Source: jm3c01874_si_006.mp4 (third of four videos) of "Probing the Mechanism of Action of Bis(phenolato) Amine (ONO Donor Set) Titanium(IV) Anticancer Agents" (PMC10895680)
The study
The authors make a series of titanium(IV) complexes, test them on human cancer cell lines in culture, and use cell, protein and kinetic assays to study how two of them, 3b and 3c, act on MCF-7 (breast cancer) and HCT-116 (colorectal cancer) cells.

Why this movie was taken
It is one of four videos, of HCT-116 and MCF-7 cells each with and without 3c. By file order this one is MCF-7 with 3c; no label in the frames gives the cell line or treatment. The dose is not stated for the video; the related kinetic study used 10 µM. Single panel, greyscale, apparently label-free transmitted light (probably phase contrast), with no fluorescent marker. The printed clock runs from 0 to 5 days; about 61 distinct frames suggest roughly 2 h between frames (inferred). Scale bar 500 µm; field 1.75 x 1.29 mm.

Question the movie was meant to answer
How do the number, shape and behaviour of MCF-7 cells change, if at all, over five days in medium containing 3c?

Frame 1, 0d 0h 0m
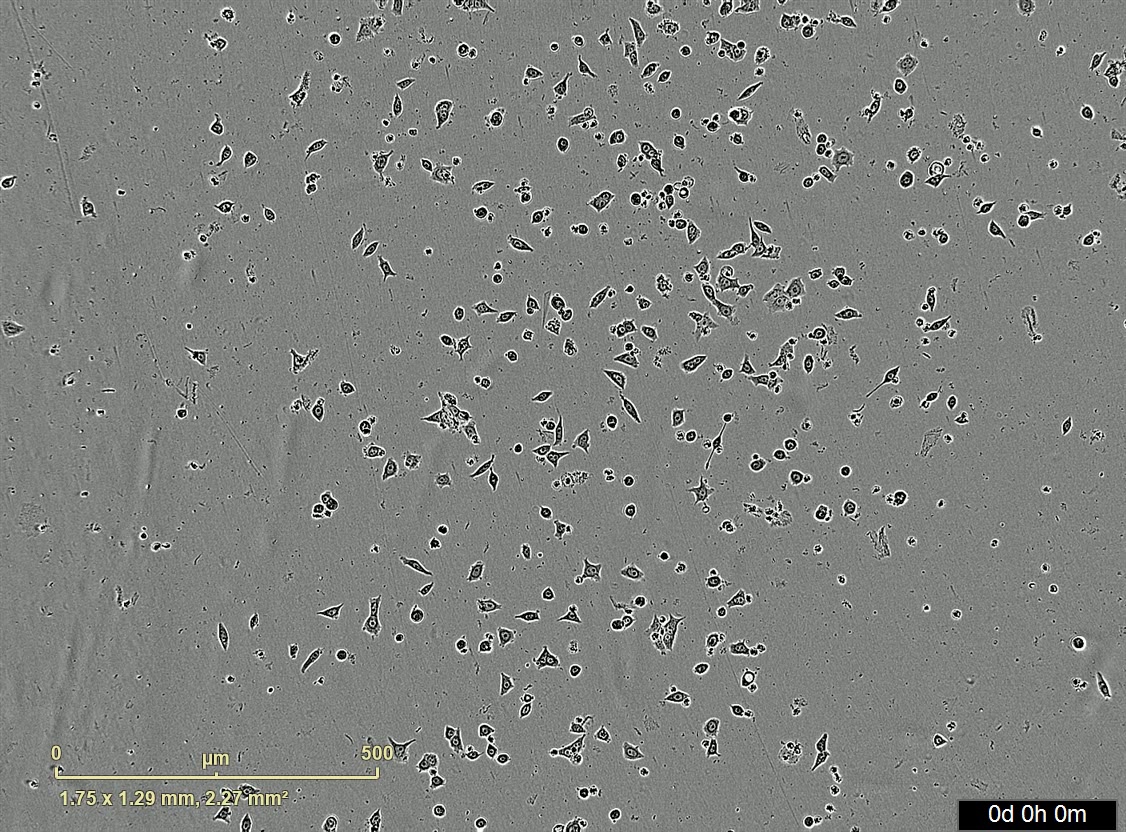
These are probably MCF-7 cells, a breast cancer line of luminal epithelial origin; file order suggests they are in medium with 3c, since no label in the frame says so. In other work, MCF-7 cells grip the substrate through integrin adhesions, spread by actin-driven protrusion, and join through E-cadherin into cohesive islands. They round up to divide, doubling roughly every one to two days, so a healthy culture could multiply several-fold in five days. They also lack functional caspase-3, so they can die by apoptosis without all its classic features. The experiment asks whether the titanium complex slows division, changes shape and adhesion, or kills the cells.

At the start the population is sparse and only partly spread. Many cells are anchored, with spindle, polygonal or star-shaped bodies about 25–40 µm long and short pointed processes, while many others are compact and round with bright phase rims. The round cells could be still attaching, in mitosis or dying, and one frame cannot separate these. Most cells are single or in small groups, so cohesive islands have not formed and there is ample free substrate. Ragged, granular clusters and scattered particles suggest that some cells are already damaged or dead, probably from plating or early treatment.

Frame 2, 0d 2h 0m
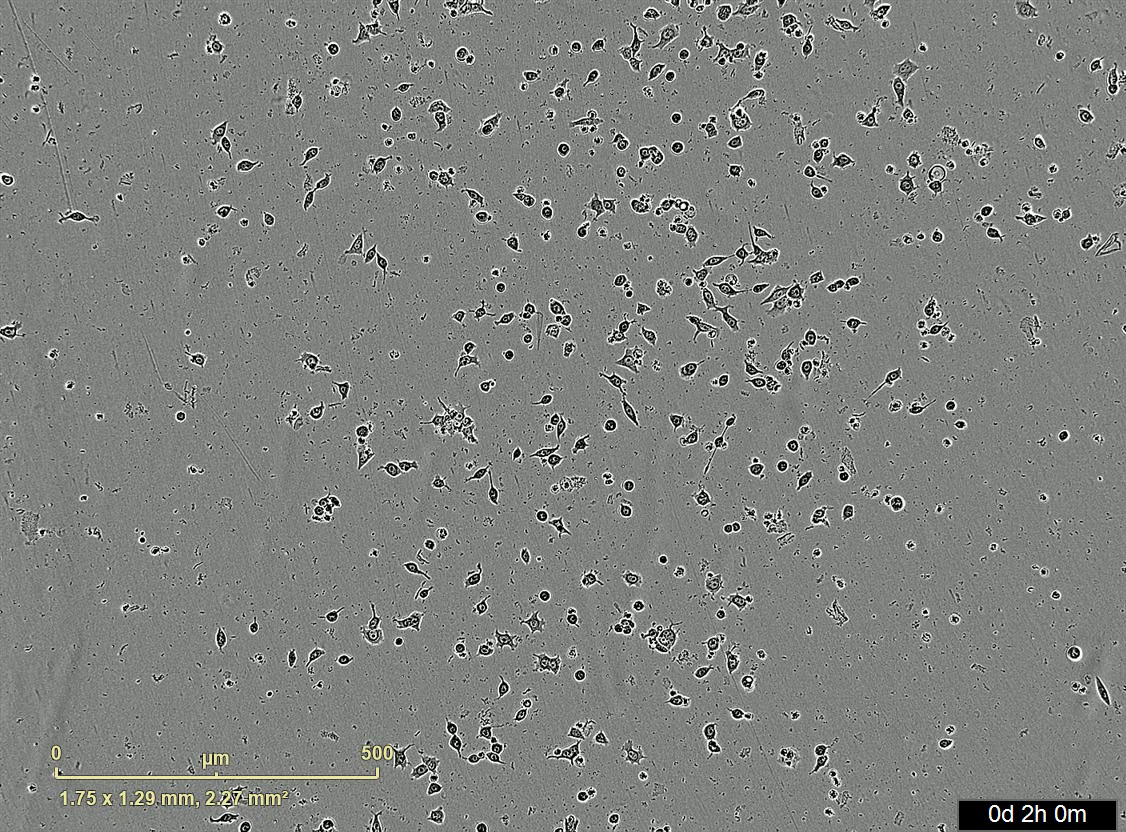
The anchored cells are alive and remodelling their shape, but the population as a whole has not spread further or clearly multiplied. Several spindle and polygonal cells near the middle of the field now have narrower bodies with thin, pointed processes. This probably reflects actomyosin pulling the cell body in while some adhesions hold, leaving retraction fibres. An early stress response to 3c would fit, but so would ordinary migration or recovery from handling. Some cells still hold or slightly lengthen a process: a tapered cell beside the long scratch keeps its one pointed process.

Many round cells remain round. Mitosis is usually brief, so persistent rounding in so many makes poor attachment or injury more likely than division for most, although two frames 2 h apart cannot exclude division in some.

Fine particles between the cells have become about half as numerous again. They may be settling cell debris or precipitate from hydrolysis of the titanium complex. The paper's other non-growing, presumably 3c-treated movie shows no such rise over the same 2 h, which favours debris from these cells if the dose was the same, but phase contrast cannot identify them.

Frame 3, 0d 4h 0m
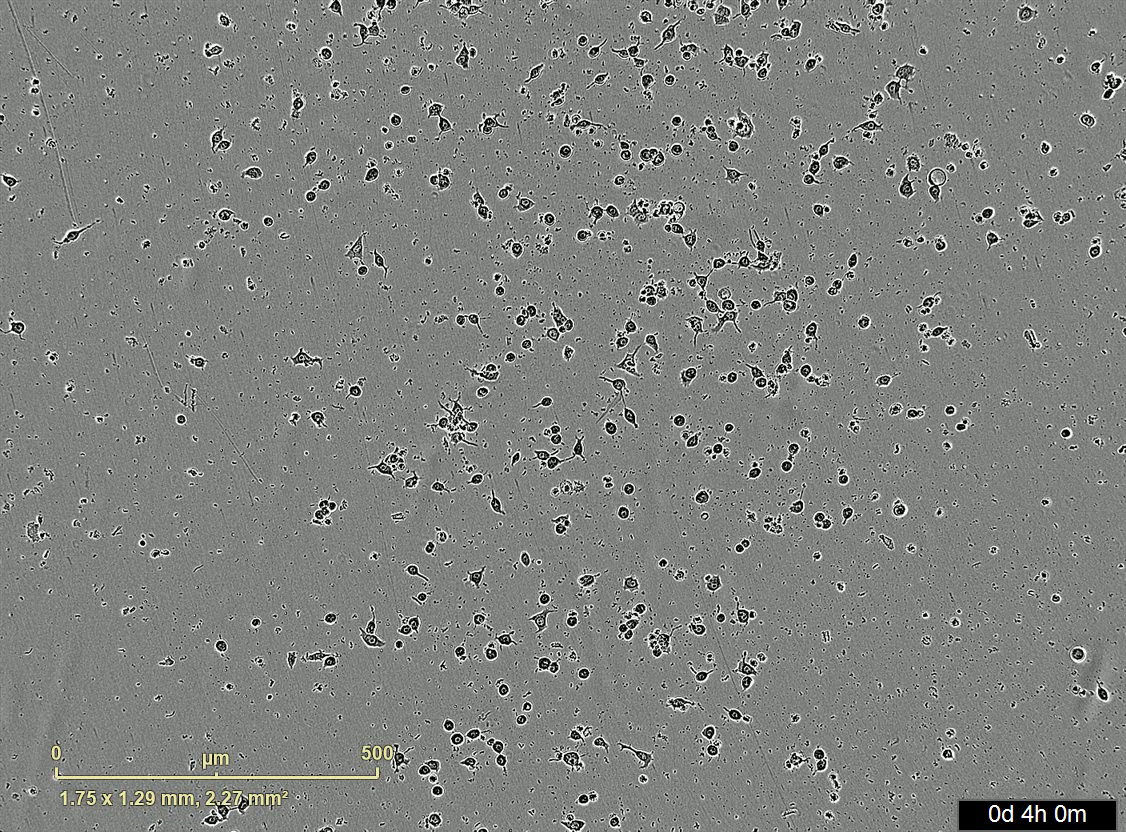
The balance among the anchored cells has tipped from spreading toward retraction: more of them are rounding up and drawing in their processes than are flattening. Near the middle of the field, the upper cell of a spindle pair has collapsed into a compact body trailing long, straight fibres. Lower down, two adjoining star-shaped cells have become smooth and nearly round. Actomyosin contraction outpacing adhesion would produce this. In the paper's growing, apparently untreated movie the covered area does not fall over the same 4 h, so early 3c toxicity is more plausible here than an effect of handling alone, though that movie's cell line is uncertain and the link remains a guess.

The response is uneven. One cell has lengthened to touch its neighbours, and another has kept broad, pointed protrusions, so some cells can still protrude and move.

Several isolated round cells have stayed round and in place since 2 h without producing a pair, which strengthens the case for poor attachment or injury over normal mitosis, although a stalled mitosis could look similar. Rounding alone does not show death, and there is no clear increase in cell number.

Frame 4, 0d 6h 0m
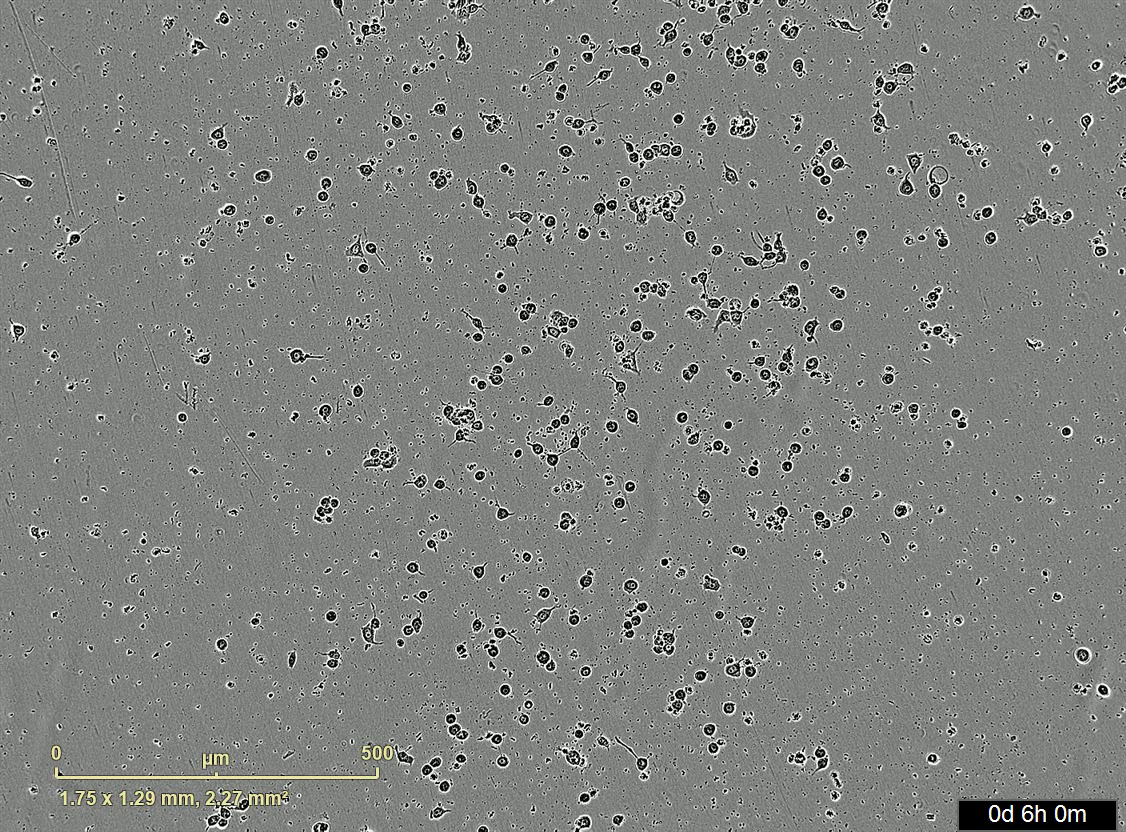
Retraction has spread through the anchored population: cells that were star- or spindle-shaped at 4 h are now mostly small, round or teardrop bodies, often with one or two thin processes left. The clusters left of centre have drawn in many of their spikes and packed together. The tapered cell beside the scratch, which still held a clear process at 4 h, has also rounded up. Some neighbours stay tethered by fine threads as their bodies shrink, which suggests that cortical contraction is outpacing the loss of adhesion, leaving retraction fibres.

A few cells still hold out or re-extend processes, so motility is not abolished. One cell right of centre now appears as two touching round bodies; it could have divided, or two overlapping cells could have separated.

Rounding this widespread, without a clear rise in number, is unlikely to be mostly mitosis. It fits early 3c stress, though poor culture condition remains possible, and rounding still does not prove death.

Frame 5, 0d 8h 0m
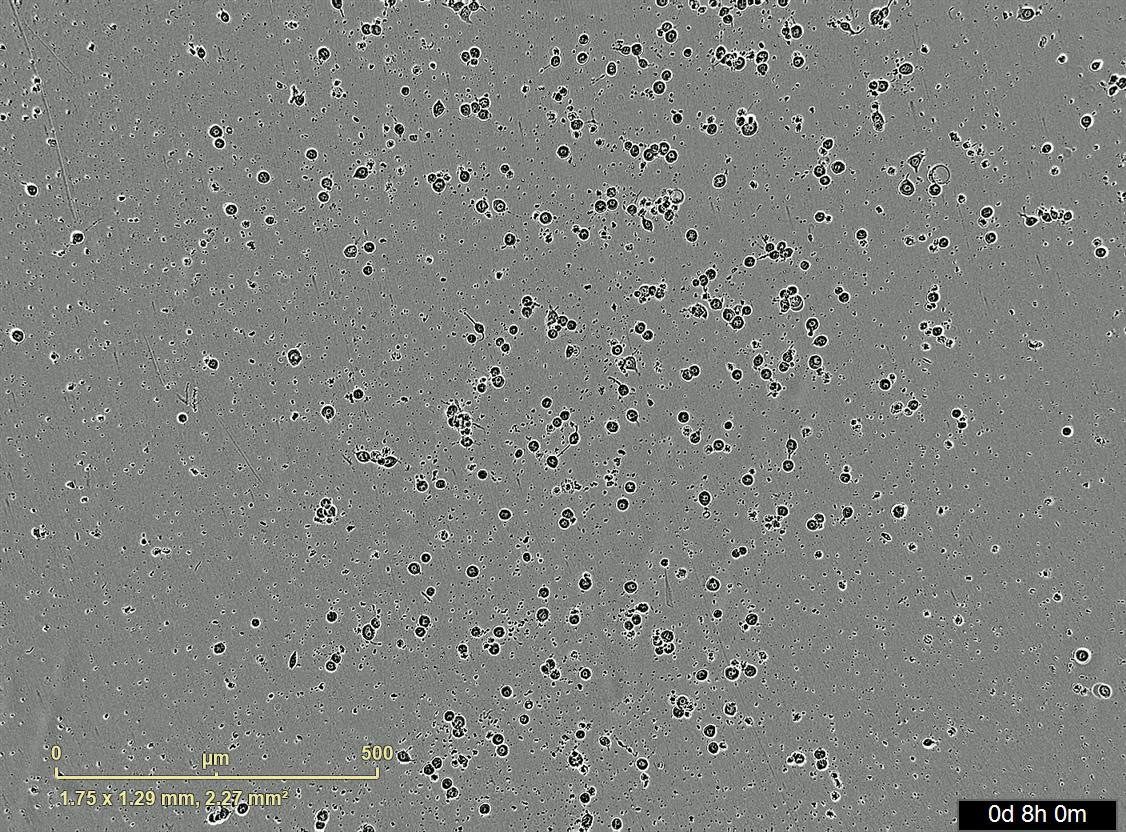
Rounding is now close to complete: most cells still anchored by processes at 6 h have pulled them in, leaving smooth round bodies, singly or in small clumps. The spindle cell and several star-shaped or teardrop cells in the lower middle of the field have all followed this course. Contraction with progressive loss of adhesion remains the likely mechanism. Near the bottom, a long continuous process has become a row of beads beside its rounded cell, so here the process probably broke down rather than being fully withdrawn, perhaps as its internal cytoskeleton failed.

The collapse is not uniform. One packed cluster left of centre has opened into two elongated cells with granular material between them, and a nearby pair remains joined by a taut thread.

In one lower-middle group, two bodies have become three; division, fragmentation or uncovering of a hidden cell could explain this. Cell number has not clearly risen. Progressive rounding fits 3c injury better than synchronised mitosis, but viability is still unproven.

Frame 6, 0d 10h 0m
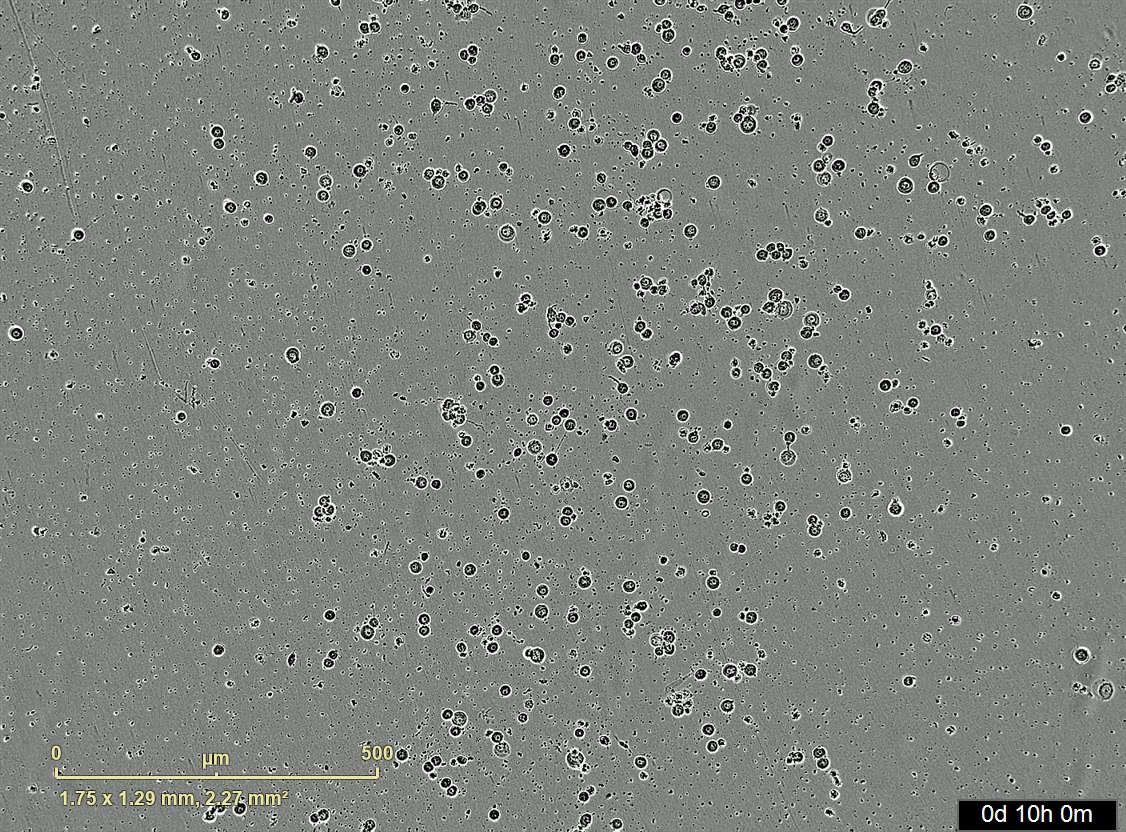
A subset of the rounded cells is now swelling and losing optical density, which suggests that the injury is moving from detachment to failing membranes. Scattered bodies that were compact and dark at 8 h are now wider, paler and granular, including the cell next to the tethered pair and members of several clumps near the bottom. Phase contrast falls when a cell takes up water or leaks protein, so failing ion pumps or a permeable plasma membrane probably underlie this. It resembles oncosis or late, secondary necrosis more than apoptotic shrinkage, but only a dye-exclusion test could confirm it, and slight focus differences may add to the paleness.

The two elongated cells left of centre have rounded, so their stretching was temporary. The nearby pair is still joined by its thread; both its cells are still dense. A lower-middle trio now appears as one large granular body with a smaller one against it, giving no support to division. Most cells remain compact, and their number has not clearly risen.

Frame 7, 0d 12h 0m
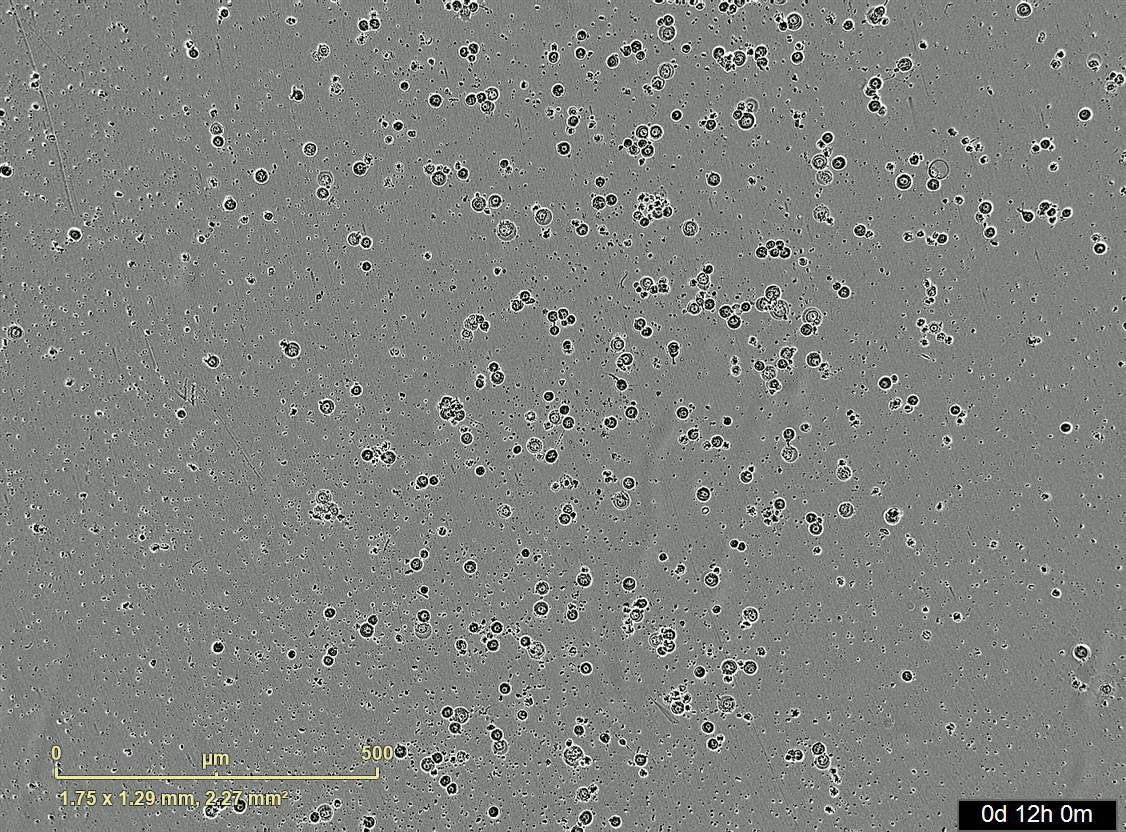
Swelling and loss of density have spread to more of the rounded cells, so membrane failure now looks like the main route of injury, entered cell by cell. In the lower middle of the field, the lower member of a stacked pair and the larger cell of a nearby doublet were compact at 10 h and are now wide, pale and granular, while their touching partners stay dense. That contrast makes focus an unlikely explanation. The three-cell clump left of centre is also breaking down, with one member swollen and the others granular. Each change took under 2 h, and several cells already pale at 10 h have not recovered, which fits irreversible loss of osmotic control, probably oncosis or secondary necrosis.

One isolated cell became pale and ragged without enlarging, so not all follow the same path. The tethered pair's thread has broken into beads, suggesting its cytoskeleton is failing too. I see no clear divisions or re-spreading.

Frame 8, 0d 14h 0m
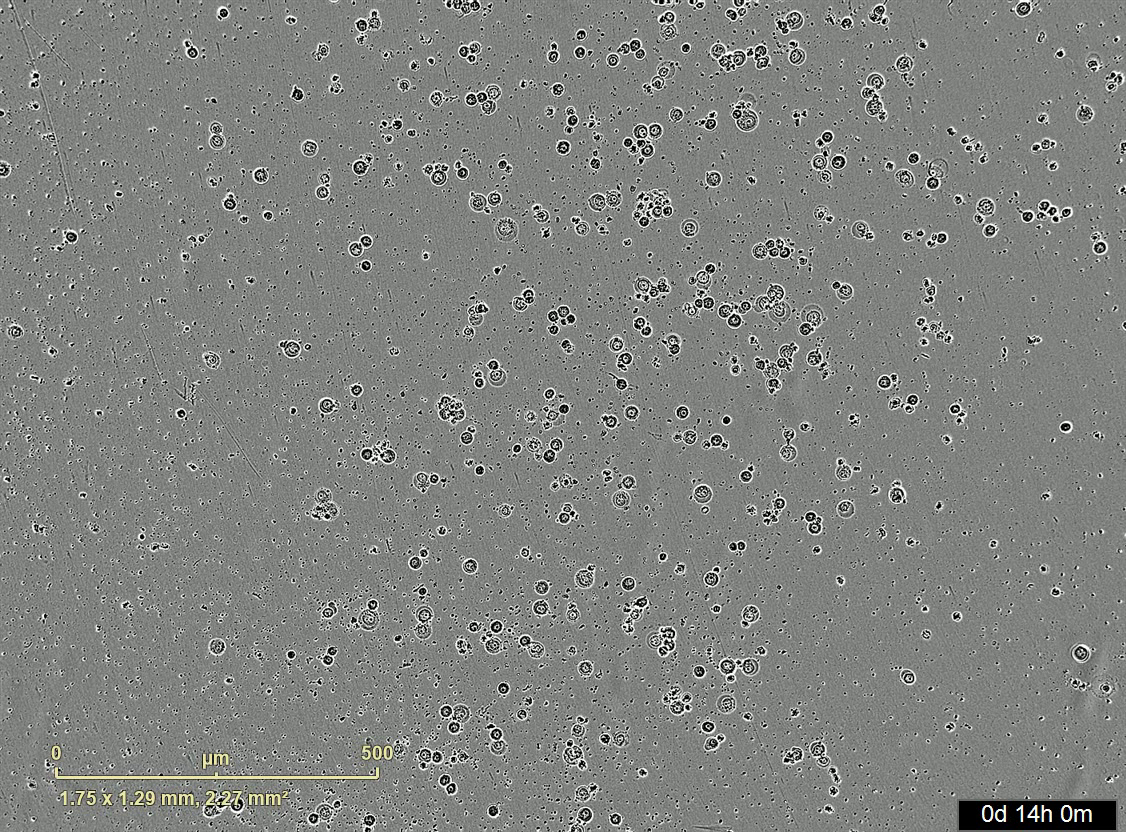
Membrane failure is accelerating: many cells that were compact at 12 h have ballooned. In the lower-middle region the larger cell of a touching pair, an isolated dense cell to its left and one in a loose group to its right have all become wide, pale and granular, while some neighbours stay compact.

Several swelling cells now show a dense, granular core inside a smooth, clear envelope, or a clear crescent on one side, as in the cell left of centre beside a smaller round partner. Water entry probably lifts the plasma membrane off a weakened actin cortex to form large blebs. That supports lytic death, either oncosis or secondary necrosis after apoptosis, but does not separate them.

Cells pale by 12 h have not regained density, though at least one looks smaller, so a ruptured cell may deflate. The tethered pair has come together: a body matching its upper cell, gone from its place beside the group above, now touches the lower cell, a shift of roughly 40 µm, and the thread is no longer visible. Residual tension in the thread may have pulled a poorly attached cell in, or the cell may simply have drifted. It does not show crawling, and I see no convincing division or re-spreading.

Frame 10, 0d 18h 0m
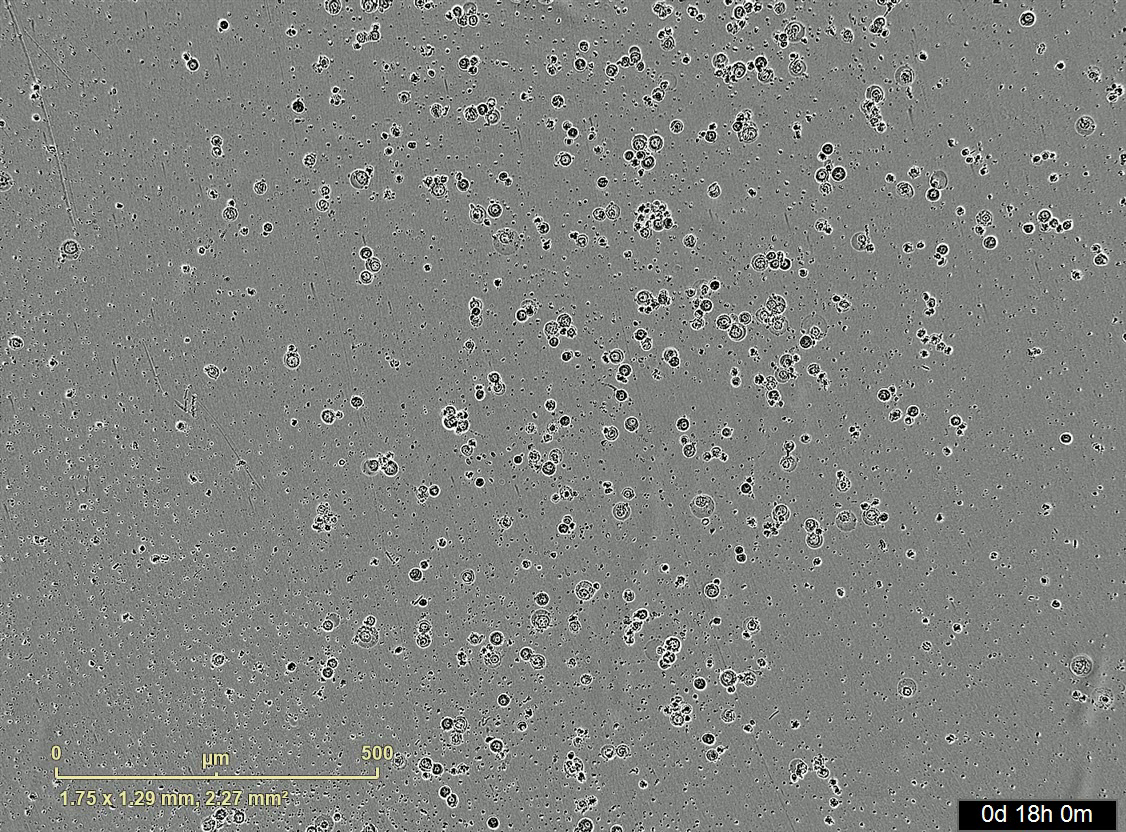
The dying cells are now passing through swelling into collapse, one after another, which strengthens the earlier guess that ballooned cells rupture and deflate. One isolated cell in the lower-middle region was compact at 14 h, had a pale envelope around an off-centre core by 16 h, and is now a small, granular remnant. Such a change fits plasma membrane rupture and loss of soluble contents. The remnant has not regained the density of an intact cell, so shrinkage is not recovery. A wide cell near the bottom has shrunk likewise, while a pale sphere against a nearby clump has faded almost to a ghost.

Other cells are just entering this path, including the one by the long scratch and an isolated cell at lower right. Near centre, one cell's envelope kept expanding and pushed its granular core to the side, which suggests the membrane has detached from the cortex. Many cells remain compact, so timing varies, perhaps with cell-cycle stage or drug uptake. No division or re-spreading is evident.

